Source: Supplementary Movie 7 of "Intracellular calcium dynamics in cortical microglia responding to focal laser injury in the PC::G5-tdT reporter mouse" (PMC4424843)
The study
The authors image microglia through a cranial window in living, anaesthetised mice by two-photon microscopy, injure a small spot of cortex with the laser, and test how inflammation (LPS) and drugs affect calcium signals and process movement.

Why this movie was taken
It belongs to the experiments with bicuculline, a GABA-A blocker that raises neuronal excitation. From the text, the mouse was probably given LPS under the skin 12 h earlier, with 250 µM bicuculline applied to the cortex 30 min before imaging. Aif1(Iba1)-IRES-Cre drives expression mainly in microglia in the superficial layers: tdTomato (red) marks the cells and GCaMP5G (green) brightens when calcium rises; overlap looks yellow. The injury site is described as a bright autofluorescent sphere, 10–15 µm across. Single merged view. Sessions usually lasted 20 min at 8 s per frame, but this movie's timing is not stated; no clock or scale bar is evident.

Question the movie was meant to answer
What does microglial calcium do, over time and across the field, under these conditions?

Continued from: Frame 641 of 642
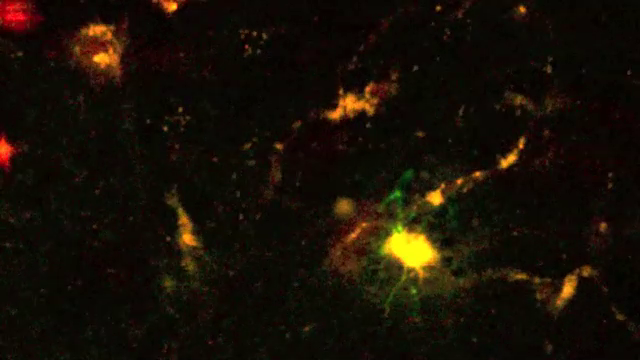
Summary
Microglia sample the cortex with fine processes. In other work, ATP/ADP from damaged cells steers those processes through P2Y12 receptors, while calcium-coupled P2Y receptors can release stored calcium. The laser lesion is already present at frame 1, ringed by a dark gap and tdTomato-dominated cells. The file holds 150 acquired images; at the study's 8 s per image it covers 20 min.

From the first minute to about frame 305 (about 9.5 min), tdTomato-rich processes move inward on nearly every flank at roughly 1–2 µm/min, if the lesion is 10–15 µm across, and fill the gap. The advance is clearest from frames 97 to 225, when focus is stable. The last side, reached by the forked cell's neighbour, closes around frames 325-349. Larger cells vanish and return along their old paths, most abruptly at frames 229-241, because the optical plane shifts.

Strong calcium events come after this arrival. A distant small cell flares briefly at frame 349. From frame 365 GCaMP lights a mesh on one flank, outer branches first, and from about 407 a second arbor, then a third flank. The mesh and third flank relight around 443-447, the second arbor around 503 and 571, the elongated cell flickers near 487, and the forked cell's neighbour fires at 579.

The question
The movie answers it well for timing and place. Microglial calcium is mostly quiet while processes converge, with only weak, uncertain flickers such as one near frame 171. It then rises in staggered, often repeated events lasting from about 8 s to a minute and a half, mainly in fine processes touching the wound. This matches the review of this reporter mouse, in which over 80% of injury-induced transients were confined to processes (PMC5713335). That review also shows synchronous microglial transients after LPS and bicuculline; here domains overlap in time but start in turn. The distant cell and the elongated cell show that activity is not confined to the wound's edge, while several distant tdTomato-rich cells show no clear transient. Depth shifts may hide events, especially around frames 61-83, 233-277 and 451-480. Without matched controls, bicuculline's effect cannot be separated from LPS or injury.

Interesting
1. Processes converge for about nine minutes with little detectable calcium, and the large transients follow contact. P2Y12 steering through Gi may not need a calcium rise, whereas contact with damaged tissue or debris may trigger one. Confidence is high in the order, low in the cause; small early signals could fall below detection. P2Y12 and P2Y6 blockers, imaged as a volume, would separate steering from signalling.

2. Neighbouring domains fire in turn, and branches of the second arbor dim and relight separately. This could reflect local ATP release and branch-level calcium control, or overlapping cells. The active arbors carry little visible tdTomato; part of the reason is that tdTomato roughly halves across the field while background GCaMP does not fall, probably bleaching. One active cell clearly has a tdTomato-labelled soma, but some arbors could be astrocytes. Faster volume imaging with an ATP sensor, then P2Y12 and GFAP staining, would test both.

3. The bright lesion roughly doubles in apparent area between frames 1 and 387, most of it after processes arrive, and fine GCaMP-rich spikes fringe it later. Process tips coating it are the likelier explanation, though spreading damage, GCaMP glow at the rim and display saturation contribute. Z-stacks with a cell-death dye and P2Y12 blockade would separate these.

